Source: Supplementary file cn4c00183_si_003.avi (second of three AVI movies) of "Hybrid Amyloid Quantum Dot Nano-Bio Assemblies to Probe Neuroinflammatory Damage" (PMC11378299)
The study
The authors coat quantum dots with lipid-PEG micelles carrying the first 16 residues of amyloid-beta (ABQDs), as a fluorescent stand-in for spherical amyloid oligomers, and test how neurons, astrocytes and microglia respond to them.

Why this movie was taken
It is one of three matched calcium recordings (vehicle, PEGQD, ABQD). By file order this is the PEGQD one: micelle-coated dots without the amyloid peptide, used as a negative control. Primary rat hippocampal neurons and astrocytes (18-21 days in culture) were primed for 10 min with 10 nM PEGQDs, then given 30 mM KCl to induce a calcium transient. Green is the calcium dye Fluo-4AM, brighter when calcium rises. Single panel, inverted microscope, 100 ms exposures every 20 s over 12 min. The printed clock reads 120 sec in the first usable frame and 720 sec in the last. The clock time of KCl addition is not stated. No scale bar; individual cells are not labelled by type.

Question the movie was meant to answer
How does calcium signal in these cells behave over time, and where, after PEGQD priming and KCl stimulation?

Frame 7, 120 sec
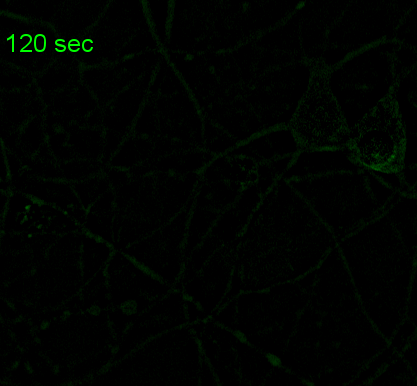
This is a cultured hippocampal network in which neurons, and astrocytes sharing the dish, hold cytosolic calcium far below the level outside by pumping it out and into the endoplasmic reticulum. Raising external potassium to 30 mM should depolarize the neurons, opening voltage-gated calcium channels and releasing glutamate, which recruits NMDA receptors. Astrocytes, with few such channels, would be expected to respond more indirectly, through transmitter receptors and internal stores. Pumps, exchangers and mitochondria then decide how fast calcium falls again. Because PEGQDs lack the amyloid peptide, this control tests whether the particle and its coating alone disturb that cycle.

The network is nearly quiet, though two neighbouring cells may be edging up: their cytoplasm is slightly brighter than at 60 sec in similar focus. They are probably neurons, from their tapered bodies and thick, dendrite-like processes, and sit in a mesh of thin neurites, some already carrying swellings. Fluo-4 seems to be shown relative to a subtracted baseline, because neurites looked darker than their surroundings at 100 sec, so dimness means little change rather than low absolute calcium. One soma is brighter along one side of its rounded, darker, probably nuclear region, perhaps where cytoplasm is thicker. Bright puncta in another cell suggest dye trapped in compartments such as lysosomes.

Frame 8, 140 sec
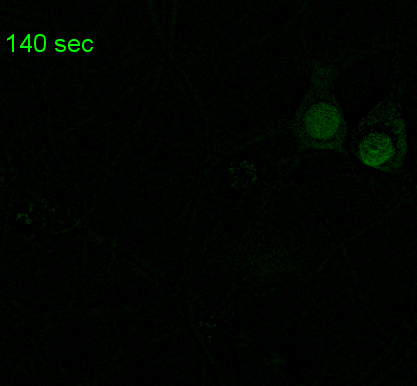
The upper-left neuron of the pair has probably begun to raise calcium ahead of the rest of the culture. Its nucleus now glows well above its cytoplasm, which brightens too. At 80 and 100 sec, when focus had also moved off the neurites and the neighbour's nucleus already showed, this nucleus stayed at baseline. Refocusing alone should have revealed it then, so local calcium entry fits better, perhaps from spontaneous firing or an early, weak depolarization. Calcium equilibrates freely across the nuclear envelope of hippocampal neurons (PMC1950097), so the nucleus should follow the cytoplasm within seconds; its greater brightness probably reflects its thickness in this layer, or Fluo-4 shining more strongly in nucleoplasm.

The neighbour's nucleus has filled too, but it did so earlier whenever focus rose, so only part of its gain can be calcium. The neurite mesh fades with the same refocusing, and the large cell below the pair is only just discernible. This is therefore not yet a network-wide depolarization, and whether KCl has arrived remains uncertain.

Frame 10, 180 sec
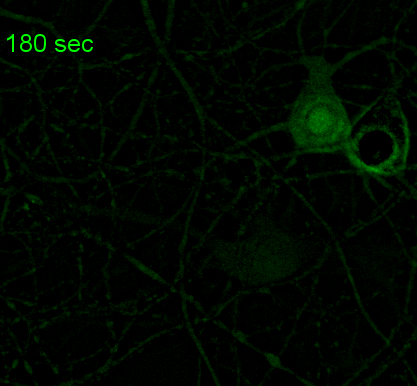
A few cells are raising calcium slowly while most of the culture stays near baseline. At 160 sec the neurites are again darker than their surroundings, as at 100 sec, yet the upper-left neuron's nucleus, then at baseline, is strongly bright, and a broad, faint cell below the pair has emerged. At 180 sec focus returns to the neurite layer, as at 120 sec, and the upper-left neuron's cytoplasm is about six times brighter above baseline than it was then, its neighbour's rim more than twice. The large cell also keeps brightening, roughly threefold since 140 sec.

So selective a rise argues against potassium depolarizing every cell at once. Spontaneous firing, or a slow effect of handling or priming, could produce it, and nothing here separates them. The neurites brighten together mainly because they are back in focus, and their varicosities, some probably presynaptic, stand out.

The neighbour's nucleus turns nearly black inside its bright cytoplasm. Calcium crosses the nuclear envelope too freely for a nucleus to empty while its cytoplasm rises, so refocusing and baseline subtraction explain this better.

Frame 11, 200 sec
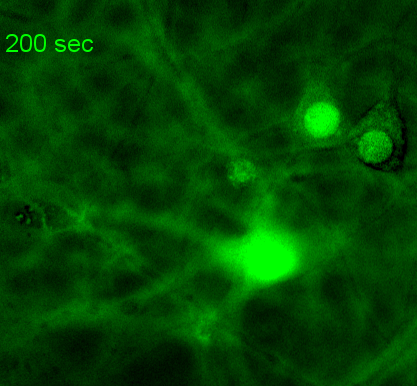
The whole network now raises calcium, within this 20-second gap and most likely because KCl depolarizes it. Signal across fields of neurites jumps about twelvefold above the subtracted baseline, which blurring cannot create. The matched vehicle and ABQD recordings also surge between 180 and 200 sec, which supports a shared KCl addition. The large cell below the neuron pair saturates Fluo-4, and its thick, branching processes brighten with it. The few cells already rising before this step are therefore overtaken by a response that involves nearly everything in view.

The large cell's identity stays open: depolarization could open calcium channels in a neuron, whereas an astrocyte would more likely respond to released glutamate or ATP by emptying internal stores. Its blurred outline suggests that it lies in another layer.

Both neuronal nuclei outshine their cytoplasm, as expected where calcium enters freely through nuclear pores and focus lies high in the somata. A granular, nucleus-sized disc nearby also brightens, probably another cell responding. The neighbour's lower rim is darker than its surroundings, probably from focus and baseline subtraction, so this need not mean calcium loss.

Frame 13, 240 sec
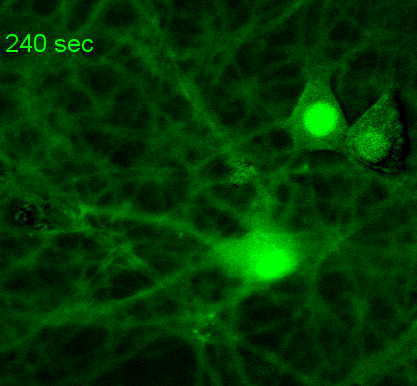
The network has already begun to clear calcium, while the upper-left neuron's nucleus is still filling. Signal averaged over fields of neurites, which changes little with focus, is down by about a fifth from the surge 40 seconds earlier. Plasma-membrane pumps, sodium-calcium exchange and mitochondria are therefore probably removing calcium faster than it enters as some channels inactivate. Calcium nevertheless stays far above its starting level, and continuing entry through slowly inactivating L-type channels could hold it there if KCl remains in the bath.

The upper-left neuron's nucleus saturates over more of its area than at 200 sec, and its cytoplasm now shows out to the dendrite base. Its neighbour's nucleus stays bright but loses some signal.

The large cell below drops out of saturation across most of its body by 220 sec, then changes little, retaining a bright, off-centre core, probably its nucleus. Some of that drop is refocusing, because the neurites sharpen at the same step. Its thick, tapering processes favour a neuron, though an astrocyte remains possible. The granular disc breaks into specks but stays brighter than its surroundings, so it may still be a responding cell.

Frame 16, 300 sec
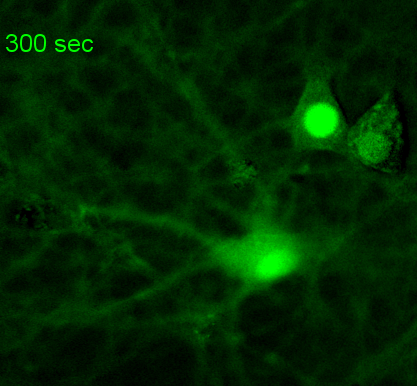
The network keeps clearing calcium, steadily and across the whole culture. Signal averaged over neurite fields is now down by nearly half from the surge 100 seconds ago, and it falls at every step whether the mesh is sharp, as at 260 sec, or blurred, as at 280 sec. Refocusing therefore cannot explain the decline; removal by pumps, exchangers and mitochondria probably exceeds entry as calcium channels inactivate, with some bleaching possible. The large cell below the pair loses brightness through its body and its saturated core shrinks, so it clears along with the neurites, while remaining far brighter than them.

The upper-left neuron's cytoplasm dims as well, but its nucleus is now almost fully saturated. Because calcium exchanges freely between nucleus and cytoplasm in these neurons (PMC1950097), the saturated display, or a plane centred on the nucleus, is a better explanation than calcium being held there.

Its neighbour's nucleus almost merges with the cytoplasm at 260 sec, then reappears as a clear disc, so that dip follows focus.

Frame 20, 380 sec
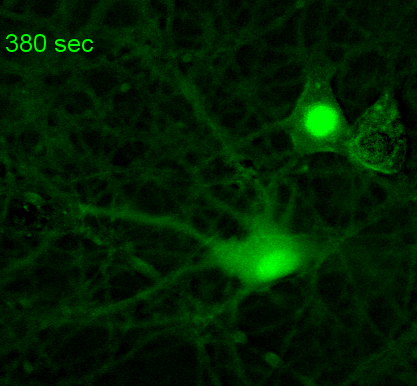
The network is still clearing calcium but approaching a plateau about three minutes after the surge. Signal over neurite fields falls by another quarter between 300 and 380 sec, in ever smaller steps, so removal and entry are coming closer to balance. The large cell's thick process dims about as much as the neurites, while its soma loses much less and stays well above its pre-surge level. Sustained high potassium raises neuronal calcium for as long as it is present (PMC7711227), so continuing L-type and other calcium entry probably sets the remaining level. The upper-left neuron's nucleus remains largely saturated, which hides its course.

Its neighbour's nucleus goes black at 340 sec as the neurites sharpen, regains signal at 360 sec and dims again by 380 sec. That reversal follows focus and is not a nuclear calcium oscillation.

Some neurites have probably swollen. One slender, spindle-shaped varicosity seen at 120 and 180 sec is about twice as wide and blunt-ended when the mesh sharpens at 340 sec, a larger change than most neurites show. Calcium-loaded or osmotically stressed neurites can swell this way. Neurites still look continuous.

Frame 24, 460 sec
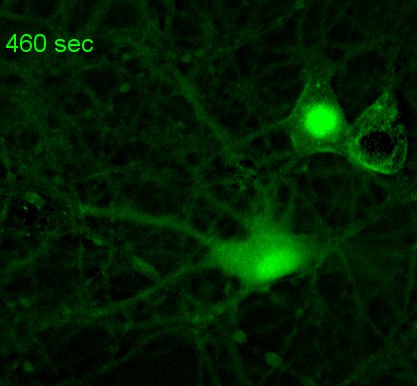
The network has reached its calcium plateau, more than four minutes after the surge. Signal over neurite fields is nearly flat from 400 to 460 sec, and the large cell keeps almost the same brightness in its soma, nucleus and thick processes, even as the mesh blurs at 400 sec and sharpens by 420 sec. Signal that steady through refocusing suggests that calcium entry and removal are close to balance, probably with potassium still high, although dye retention could contribute.

The pair differ more clearly. The upper-left neuron's nucleus stays bright, though only about half of it is saturated at 440 sec. Its neighbour's nucleus fills dimly at 400 sec and is black by 420 sec, while the lower rim of its cytoplasm is brighter at 440 sec than at 340 sec in similarly sharp frames. The neighbour has therefore not simply returned to rest; its signal is moving away from the nucleus in this plane, through a change in cell shape, dye distribution or calcium that one plane cannot separate.

The granular disc returns at 400 sec along with that nucleus, so it is probably another cell's nucleus, which need not mean a new calcium response. Neurites remain continuous, with swellings still present.

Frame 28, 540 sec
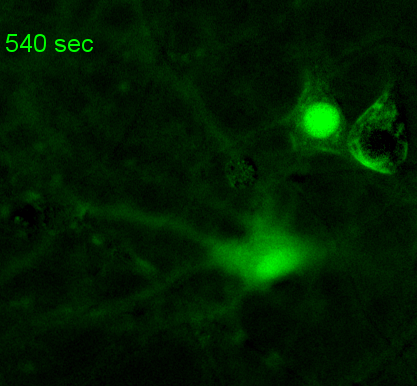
The responsive cells hold their calcium plateau more than five minutes after the surge, with a very slow decline in the large cell. Its soma and nucleus dim by a few per cent, as expected if removal edges ahead of entry, though its softening outline and some bleaching could contribute. The neurites blur as focus drifts up into the somata, but the light averaged over their fields stays flat, so they have not lost measurable calcium.

The upper-left neuron's nucleus stays largely saturated and the cytoplasm around it keeps about the same overall brightness, so there is no sign here that nucleus and cytoplasm are clearing at different rates.

Its neighbour's nucleus now stays dark even as the mesh blurs and the granular disc returns, conditions under which it filled at 400 sec. Focus alone therefore explains its darkness poorly; its signal has probably fallen toward the subtracted baseline. The lower rim of its cytoplasm stays bright and even strengthens slightly. Calcium exchanges too freely between the two compartments for a lasting opposite change to be easily explained by calcium, so the cell may be changing shape or redistributing dye.

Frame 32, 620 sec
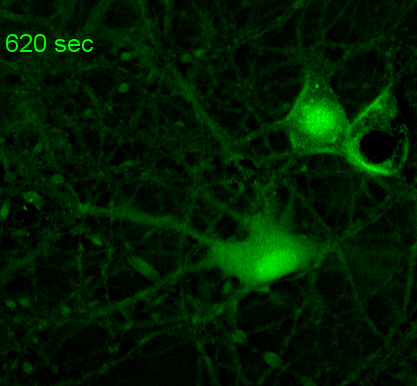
The responsive cells are still holding calcium above rest about seven minutes after the surge, with entry and removal close to balance. Focus returns to the neurite layer by 560 sec and then stays nearly fixed, and over the next minute the neurite mesh and the large cell's soma and processes barely change. The large cell does not regain the few per cent it had lost by 540 sec when its outline sharpens, so that loss was probably slow clearance or bleaching rather than defocus.

The upper-left neuron's nucleus drops out of saturation at the refocusing step, to a level lower than in the sharp frames at 340 and 440 sec, then slips a little further. Its cytoplasm edges up slightly over the same minute. Some nuclear signal has therefore been lost, but if nuclear calcium were simply being cleared, the cytoplasm should fall with it; a slightly different plane, a change in cell height or dye redistribution fits as well.

Its neighbour's nucleus is now completely black inside a steady, bright rim, so the two neurons may be undergoing a similar change to different degrees. Neurites remain continuous, with swellings but no visible fragmentation.

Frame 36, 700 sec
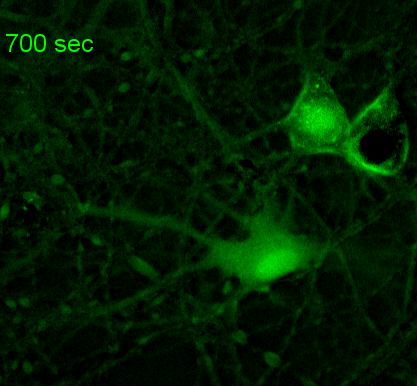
The network is still holding raised calcium more than eight minutes after the surge, with the large cell declining very slowly. Its soma dims by a few per cent since 640 sec and its nucleus slightly less consistently, while the thick process and the neurites with their swellings hold steady. Removal is probably just ahead of entry in the soma, although bleaching could account for so small a loss.

The upper-left neuron's nucleus keeps dimming gradually, as it has since 560 sec, while its cytoplasm becomes slightly brighter. The mesh stays in similar focus, so a large refocusing is unlikely. These opposite changes do not fit simple nuclear clearance, because calcium equilibrates across the nuclear envelope of hippocampal neurons in seconds (PMC1950097) and both compartments should fall together. A small change in cell height or focal plane, suggested by the crisper membrane edge, or dye moving into cytoplasmic organelles is more plausible.

The neighbour's nucleus stays black within its bright rim. Neurites remain continuous.

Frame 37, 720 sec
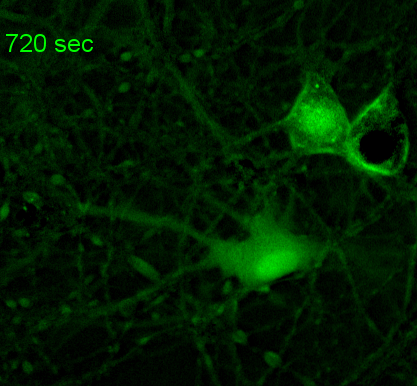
The network ends the recording with calcium still raised, almost nine minutes after the surge. Neurites, their swellings and the large cell's thick process hold steady, so entry and removal still look nearly balanced there, while the large cell's soma and nucleus are slightly dimmer again. Since 560 sec its soma has lost about a tenth of its signal, from slow clearance, bleaching or both. Over the same time the upper-left neuron's nucleus has lost about an eighth while its cytoplasm has gained about as much, so the two now blend. Such an exchange does not look like calcium clearance; it could come from a slightly shifted plane, a change in cell height or dye settling into organelles, as the crisp cytoplasmic puncta suggest. The neighbour's nucleus stays black within its bright rim.

The recording therefore shows a fast rise, two to three minutes of clearance and an incomplete recovery, as expected if potassium remains high. Neurites stay continuous, but at least one swelling is far wider than before the surge, so structure is not wholly unchanged. Saturation and baseline subtraction limit the amplitudes, and one field per treatment cannot show whether PEGQDs alter the response.

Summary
Neurons keep cytosolic calcium low with pumps, exchangers and stores. High potassium depolarizes them and opens calcium channels, while astrocytes should respond mainly through released transmitter. From 120 to 180 sec the upper-left neuron of the pair, its neighbour's cytoplasm and, faintly, the large cell below raised calcium while most of the culture stayed near baseline; frames in similar focus show that this was not refocusing alone. Between 180 and 200 sec the whole culture surged, about twelvefold across neurite fields, most likely when KCl arrived. Clearance began at once, with a time constant near 80 seconds, and reached a plateau by about 400 sec at roughly a third to two fifths of the surge signal. The large cell fell out of saturation by 220 sec and later declined only slowly, as expected if entry and removal nearly balance in sustained potassium. In both neurons the nucleus later lost signal while cytoplasm held or brightened. Neurites remained continuous, but some swelled.

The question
The movie answers partly. Calcium rose early in a few cells, then everywhere between 180 and 200 sec, most strongly in the large cell and neuronal nuclei. Recovery was incomplete: neurite fields fell smoothly to a plateau through every focus change, and the large cell stayed high to 720 sec. The 160, 200, 300, 400 and 720 sec frames show this best. Vehicle and ABQD recordings surge in the same interval and also keep a plateau, and both show faint rises in a few cells beforehand, so neither feature is unique to PEGQDs. Saturation, baseline subtraction and one field each prevent ranking the treatments. KCl timing and cell types are unconfirmed.

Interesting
1. Both neighbouring neurons lose nuclear signal while cytoplasm holds or brightens, one earlier and more completely. Calcium crosses the nuclear envelope freely in hippocampal neurons (PMC1950097), so slow nuclear clearance is unlikely; cell shape, focal plane or dye redistribution are better candidates. I am fairly confident of the change, not of its cause. Confocal stacks with nuclear and cytosolic ratiometric sensors would test it.

2. One neurite varicosity widens more than twofold, from a slender spindle at 180 sec to a blunt swelling by 340 sec, while most neurites change much less. Calcium-driven or osmotic swelling is possible; dendritic beads elsewhere hold high calcium and shrink under hyperosmotic treatment (PMC12502544). Confidence is moderate for this swelling and low for its cause. A calcium-independent membrane marker imaged in stacks, with and without KCl, external calcium or NMDA-receptor block, would separate these explanations.

3. A few cells raise calcium a minute before the culture does. Spontaneous firing, handling or priming could explain it. Confidence that the upper-left neuron's early rise is real is fairly high, but not in its cause. Unprimed, undisturbed recordings with tetrodotoxin, and a logged KCl time, would distinguish them.

